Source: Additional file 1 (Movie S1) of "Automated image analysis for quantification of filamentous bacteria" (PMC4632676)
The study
The authors test image-analysis algorithms for the oCelloScope, a digital time-lapse microscope that scans through a fluid sample, on E. coli strains exposed to β-lactam antibiotics, with a view to early susceptibility testing.

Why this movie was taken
It compares E. coli in broth without antibiotic (top strip, "Positive control") and with piperacillin at 64 mg/L (second strip, "PIP 64"). The graphs are labelled "E. coli in blood", probably the strain from a patient's positive blood culture, but the text cites the movie when discussing a reference strain, so the strain is not certain. Images are unstained, with no fluorescent marker. Below are graphs for the control (left) and piperacillin (right), drawn as time advances. Blue is normalized SESA, a growth measure based on the image area covered by bacteria; green is average object length in µm (SEAL algorithm). SEAL can be inaccurate when cells overlap or are crowded. The time axis runs from 00:00 to 07:00 (hours:minutes). The methods state a scan every 15 min; the movie's own interval is not stated. No scale bar.

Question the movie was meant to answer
How do the amount and the length of the bacteria compare over time with and without piperacillin?

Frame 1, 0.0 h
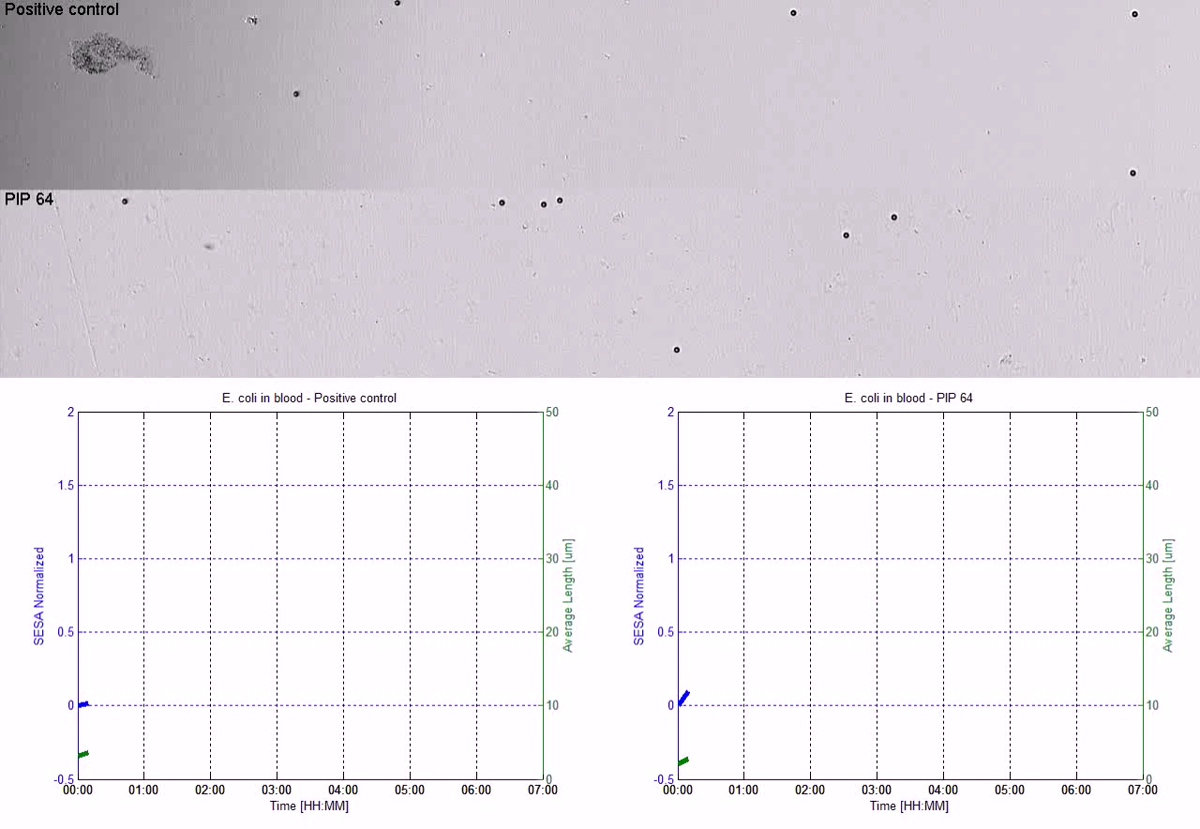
Two populations of *E. coli* are starting in broth, one untreated and one facing piperacillin. A growing rod inserts new peptidoglycan along its side wall, then builds a septum across the middle and splits, so its length stays within a few micrometres while cell number climbs. Piperacillin acylates the penicillin-binding proteins that crosslink this wall. In other work on *E. coli* it favours PBP3 (FtsI), the septal enzyme, so cells keep elongating without dividing and become filaments; broader PBP inhibition, or failure of the weakened wall, leads to lysis. A strain with enough β-lactamase could instead destroy the drug and divide normally. Tracking covered area and length together can separate these outcomes, because filaments add biomass without adding cells.

Both populations are still sparse, with tiny, faint, unstained specks scattered through the fluid, many too small to identify individually. Average object length is about 3–4 µm in the control and 2–3 µm with piperacillin, consistent with ordinary short rods and no filamentation yet. SESA sits near zero in both; the slight early rise with piperacillin is too brief to call growth. The dark, round bodies and the granular clump in the control are probably not single bacteria, and may be sample debris or blood-derived material.

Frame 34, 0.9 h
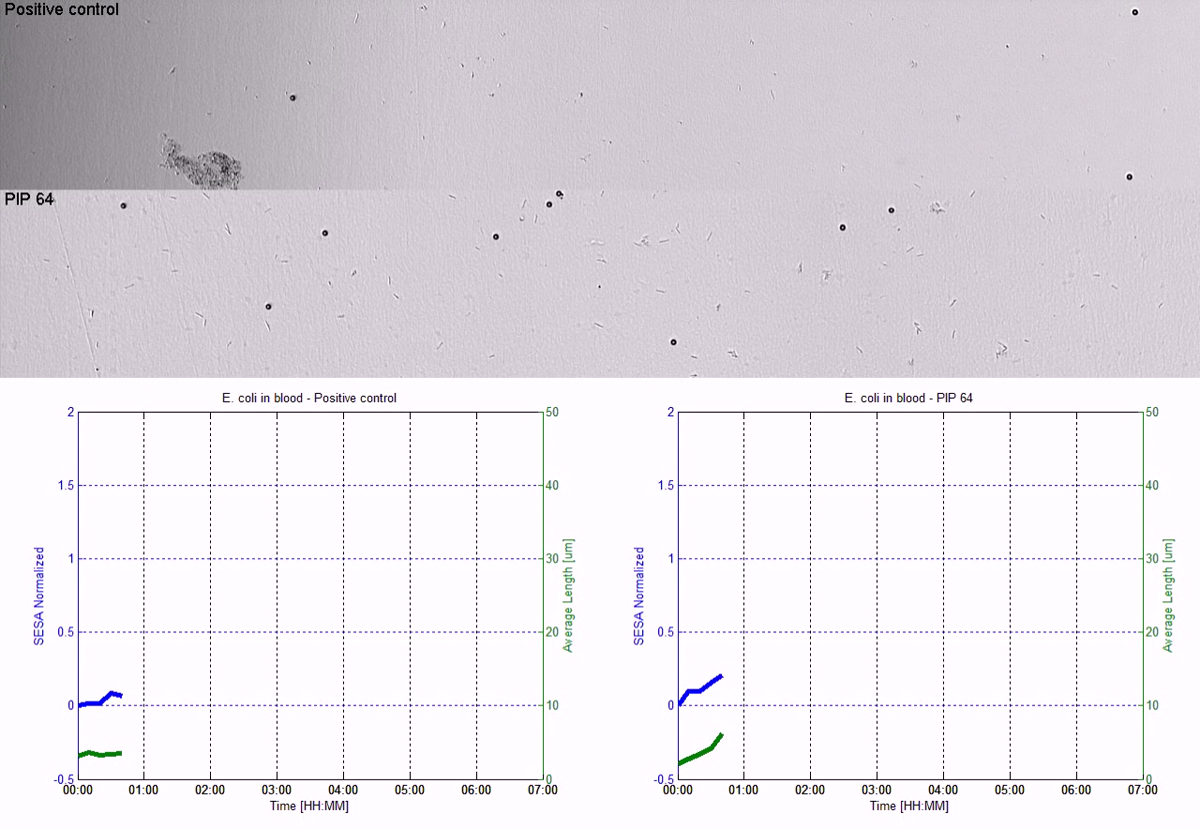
Piperacillin-treated cells are now elongating, apparently without dividing: by about 40 min on the graph axis, their average length has climbed from 2–3 to about 6 µm, most steeply in the last step. Many specks have given way to distinct thin rods, some clearly longer than those in the control. The drug has probably blocked PBP3, so septa cannot be completed while the PBP2-dependent elongation machinery keeps extending the side wall. Elongation alone does not rule out drug destruction by β-lactamase, because β-lactamase-producing *E. coli* can also filament at first under a β-lactam, as shown with cefotaxime (PMC4367913); what matters is whether these cells later resume dividing.

SESA has risen to about 0.2, so the early upturn I called too brief now looks like the start of a trend. It probably reflects biomass added by longer cells, though cells settling into view could add to it, since more rods are visible.

Control cells remain near 3.5 µm with SESA below 0.1, consistent with a sparse population in lag or early growth. No division can be followed directly.

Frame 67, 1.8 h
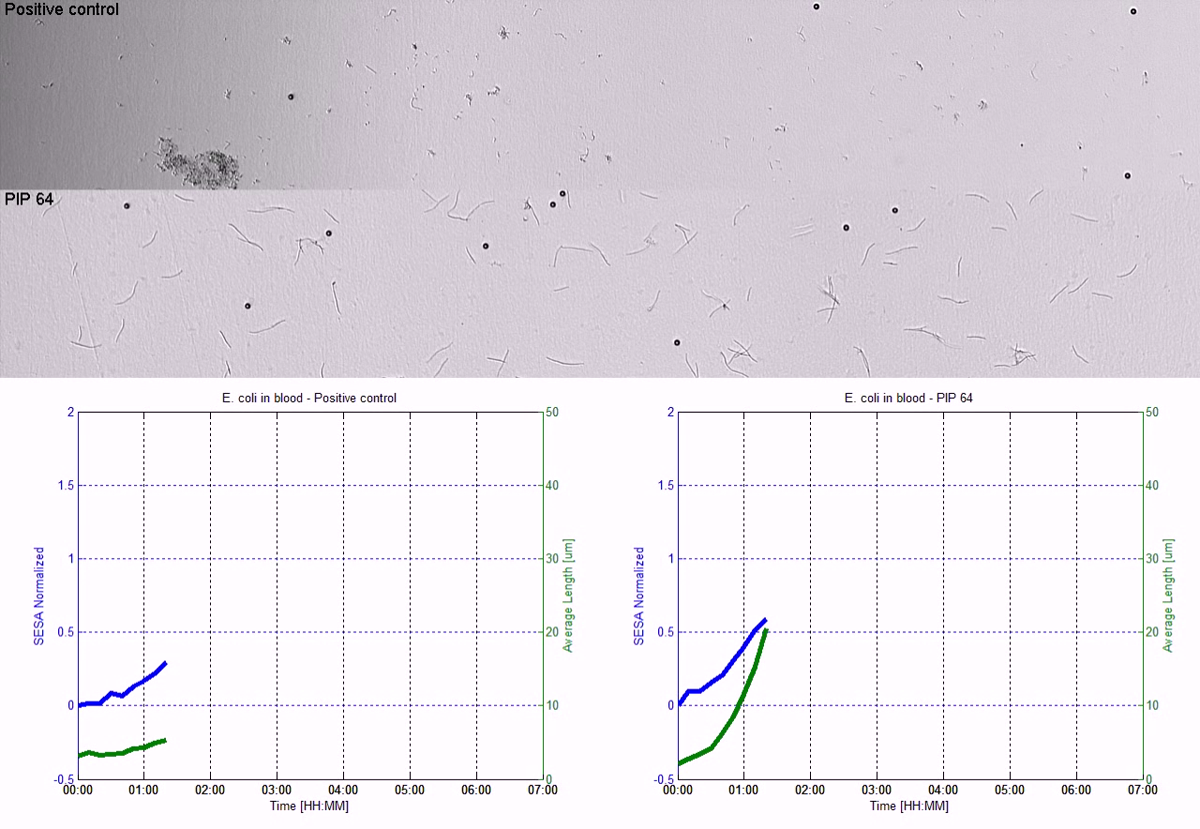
Piperacillin-treated cells are now true filaments. By about 1 h 20 min on the graph axis their average length has reached 20 µm, up from 6 µm forty minutes earlier, a doubling roughly every 23 min. That pace is close to the mass doubling time known for *E. coli* in rich broth, so biosynthesis and side-wall insertion are probably running nearly unchecked while septation is blocked. Threads lengthen while the number of separate treated objects stays near 80, whereas control objects more than double, so growth without division is well supported and fits selective PBP3 inhibition. Many scattered rods have become long, gently curved threads, with no obvious bulging or lysis at this resolution. Several threads also radiate from small granular patches present since the start, which were probably clumps containing live cells. Crossing filaments may inflate some lengths, but isolated ones have clearly lengthened too.

SESA has reached nearly 0.6, against 0.3 in the control, so covered area alone would make the drug look harmless; length exposes the division failure.

Control cells are leaving lag, with more specks and small clusters. Their average length rises only to about 5 µm, probably through larger growing cells or touching siblings counted as one object.

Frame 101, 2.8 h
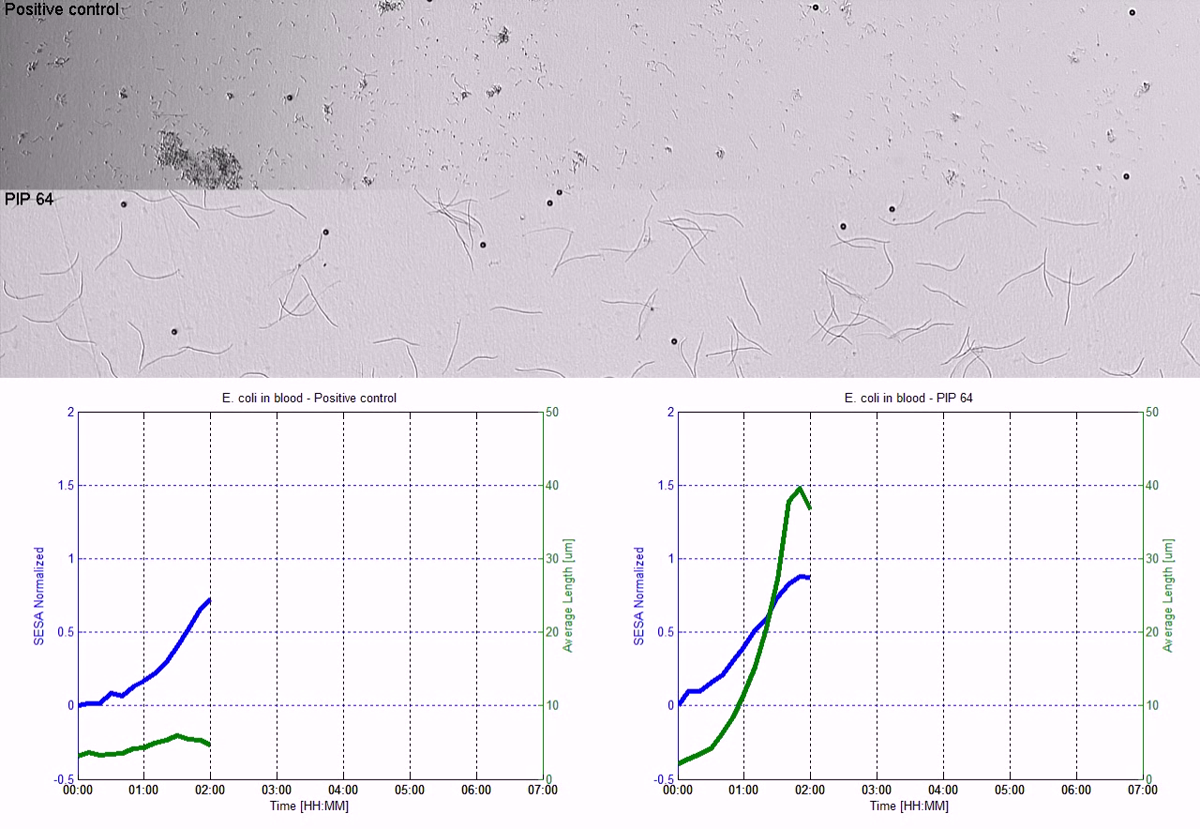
Piperacillin-treated filaments have stopped elongating after a last burst. Their average length climbed from 20 to about 38 µm by 1 h 40 min on the graph axis, then slowed, peaked near 40 µm and slipped to 37 µm by 2 h; SESA flattened just below 0.9. This is a stall in growth of the individual cell and not only losses cancelling gains: one isolated filament lengthened about 1.4-fold between 1 h 30 min and 1 h 40 min, then by only about 5% up to 2 h, and its neighbours stall too. Untreated cells are still growing fast, so the broth is probably not exhausted; side-wall synthesis is more likely failing under the drug. At 2 h the first filament pales along its whole length while the threads it touches stay dark, which could be early lysis emptying the cell. In other work, PBP3-inhibited filaments bulge at midcell and lyse (PMC7082316). No bulge is resolved here, so death is not yet shown, and crossings make the small length drop unreliable.

Control cells are multiplying: SESA has more than doubled to 0.7, with many new specks and denser clusters, while average length peaked near 6 µm and fell below 5 µm. That fits cells that enlarged on leaving lag and are now dividing, so new biomass becomes more cells.

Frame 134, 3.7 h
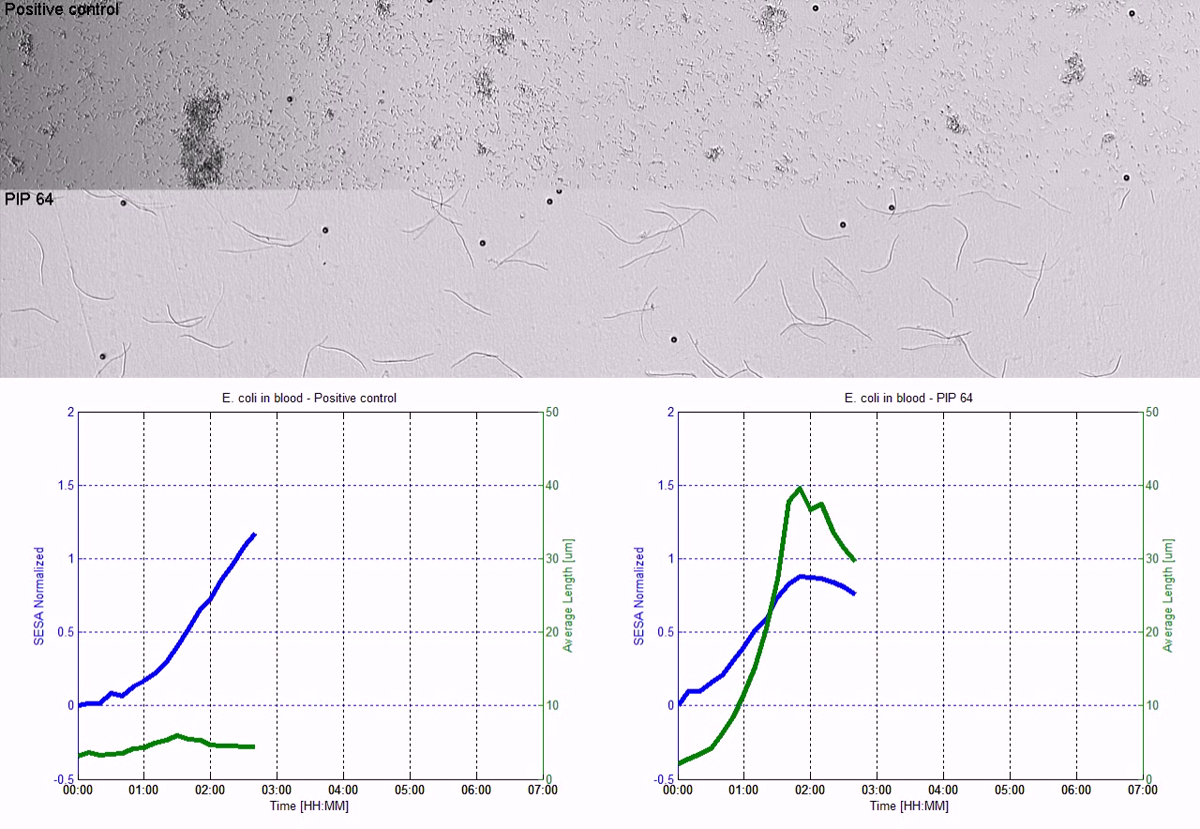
The filaments are now being lost with no new growth to replace them, and lysis is the likeliest cause. From 2 h to 2 h 40 min on the graph axis their SESA slips from 0.87 to about 0.76 and average length from 37 to 30 µm. In one looped group, the threads drift apart with the fluid and most stay dark, but one turns progressively thinner and paler over successive scans while its neighbours keep their contrast; elsewhere faint threads lie where dark ones had been. A filament emptied of cytoplasm would look like this, and a focus shift would not spare the neighbours. Drift still carries some cells out of view. Resumed division would shorten cells without cutting total area, so it fits poorly. The longest tenth of the dark threads stay as long as before, so average length probably falls because some filaments leave only short remnants and tangles break up. No bulge or rupture is resolved, and many filaments persist.

Control cells keep dividing: SESA climbs steadily to about 1.17, overtaking the treated population, while length holds near 4.5 µm. Short rods now crowd the fluid and clusters enlarge, so the granular clump I suspected was debris probably contains many aggregated bacteria.

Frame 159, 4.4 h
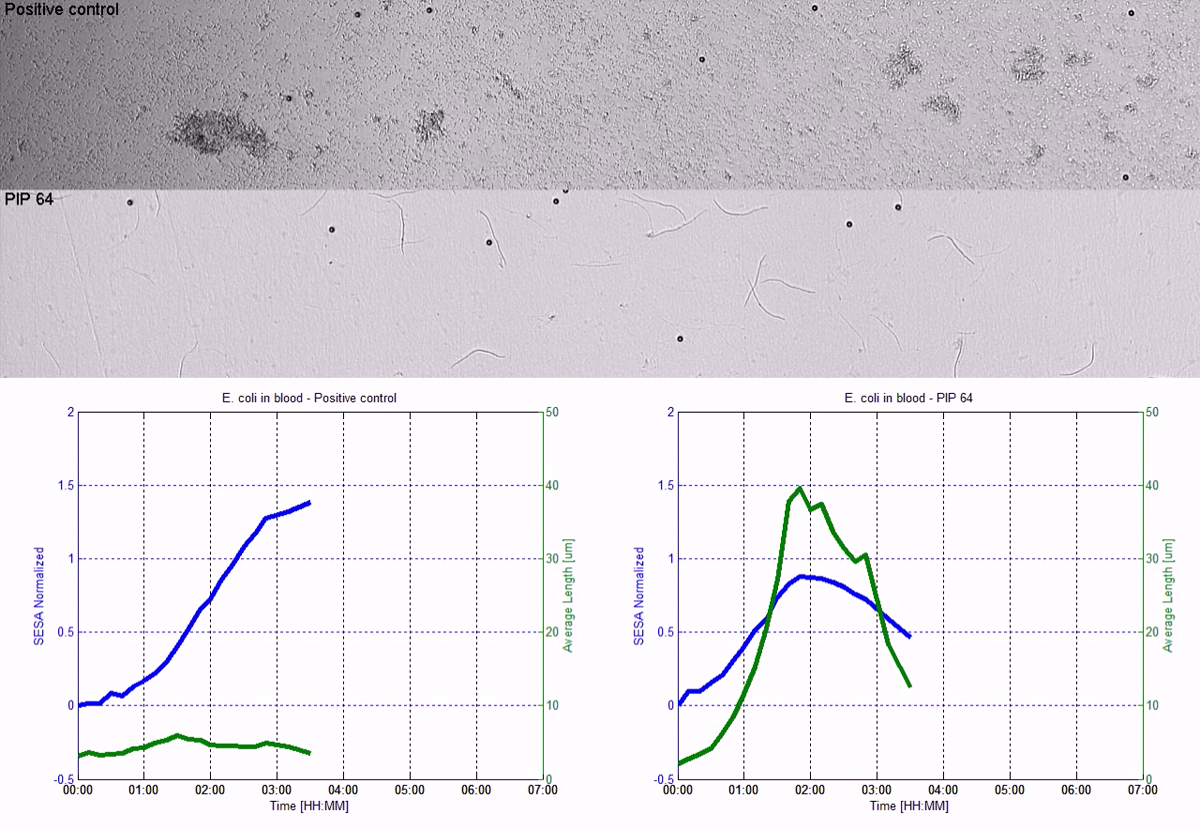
The treated population is collapsing, and most filaments have probably lysed. From 2 h 40 min to 3 h 30 min on the graph axis, SESA falls from 0.76 to 0.47, about twice the earlier rate, and only about a third of the long dark threads remain. Many dark filaments turn into thin, pale threads while others beside them stay sharp, which favours emptied cell envelopes (ghosts) over focus drift, although no rupture is caught. Some groups also drift, so a few losses are cells leaving the view. The staggered loss suggests each cell fails when its own wall gives way, probably where unfinished septa leave it weak.

Average length drops from 30 to about 12.5 µm, yet the surviving filaments remain long and show no clear division. As filaments vanish, small remnants and background specks probably weigh more in the average.

Control cells now carpet the fluid. Their SESA rise slows after 2 h 50 min, reaching 1.38, probably because crowded cells overlap, though growth may also be slowing. Length slips to about 3.5 µm, which could mean smaller cells as nutrients run down, but crowding makes SEAL unreliable.

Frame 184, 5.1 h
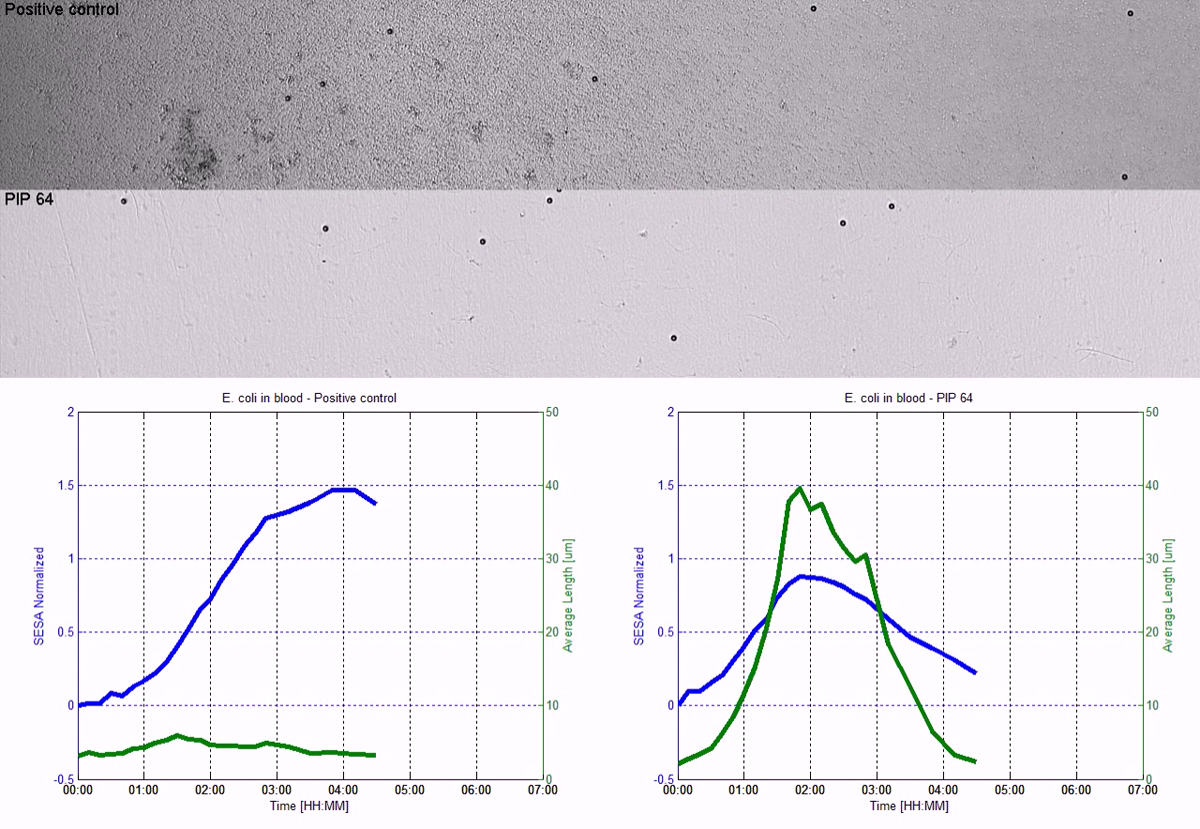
The treated population is almost gone, which strengthens the case for lysis. Filaments sharp at the start fade or vanish in place, and where several threads had grown out of one granular patch, only the patch persists; it was there from the start, so it is not wreckage of those filaments alone. Some faint threads remain, probably ghosts whose cytoplasm has leaked out. From 3 h 30 min to 4 h 30 min on the graph axis, treated SESA falls from 0.47 to 0.22, more slowly than before, probably because few intact cells are left to burst. Average length drops to about 2.4 µm, close to its starting value, but this is not a return to short dividing rods: area is falling and no new rods multiply, so fragments and background specks probably dominate the average.

Control SESA plateaus near 1.47, then dips to 1.38, while length stays near 3.3 µm. Cells may be nearing stationary phase, but the dip coincides with part of the dense field losing more than half its cell texture. A round body in that zone stays sharp, so focus has held, and the fluid there is no brighter, so the cells have not simply lysed. They have probably left the imaged layer, by flow, sinking or swimming; loose bodies and clusters shift along the well in the same step.

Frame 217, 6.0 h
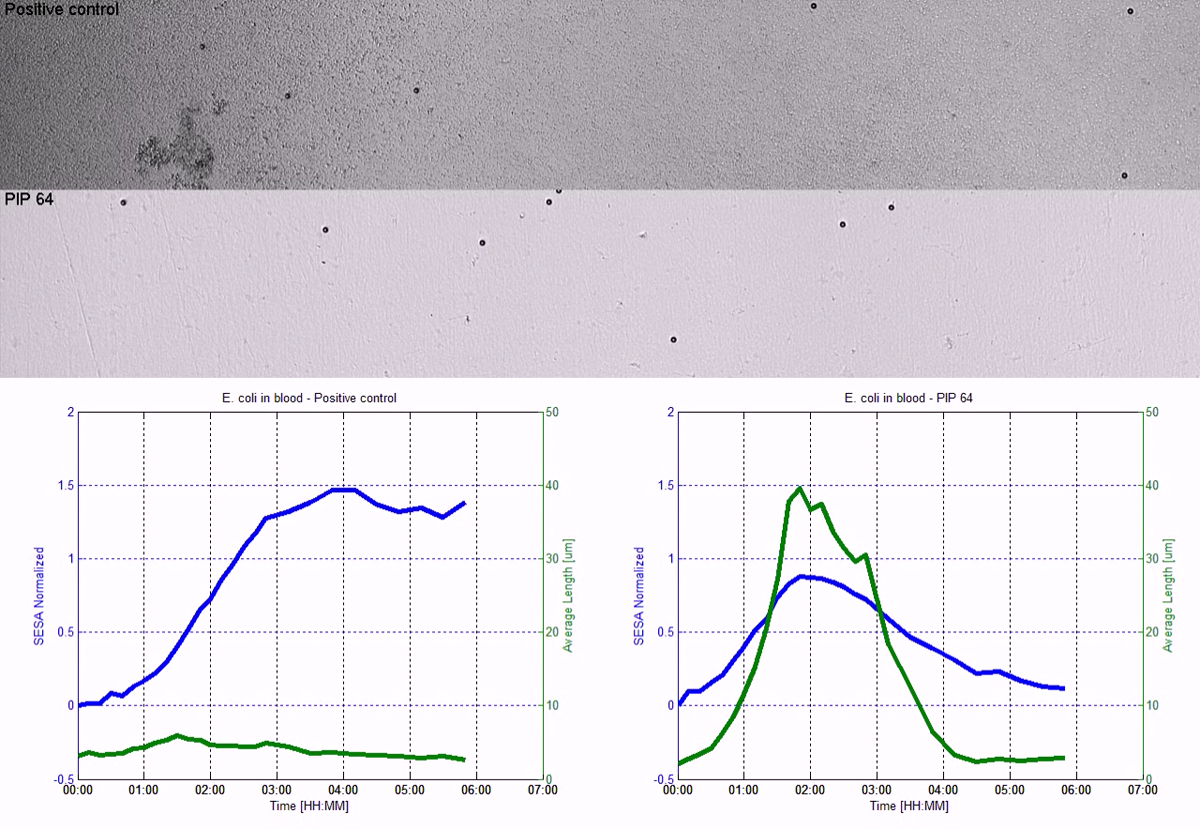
The treated population has almost finished dying, with no sign of regrowth. From 4 h 30 min to 5 h 50 min on the graph axis, its SESA falls more slowly, from 0.22 to 0.11, while average length stays at 2.4–2.9 µm. A resistant subpopulation would push area up, so the remaining short objects are probably mostly fragments and background. Several faint threads stay in place while losing contrast, which favours emptied envelopes slowly breaking down over intact filaments drifting out of focus. One darker filament appears at the field edge and is gone by the end, so a few intact cells may remain, and drift explains some losses.

Control SESA wavers between 1.28 and 1.38 without net growth. The sparse zone spreads and its fluid brightens, then regains some fine cell texture and darkens again as SESA recovers, while a fixed round body there stays sharp throughout. That fits cells moving out of and back into the imaged region rather than turbidity hiding them or mass death. Length slips to about 2.7 µm, consistent with stationary-phase shortening but unreliable in this crowd. Small clusters thin out while the large clump broadens, probably through aggregation.

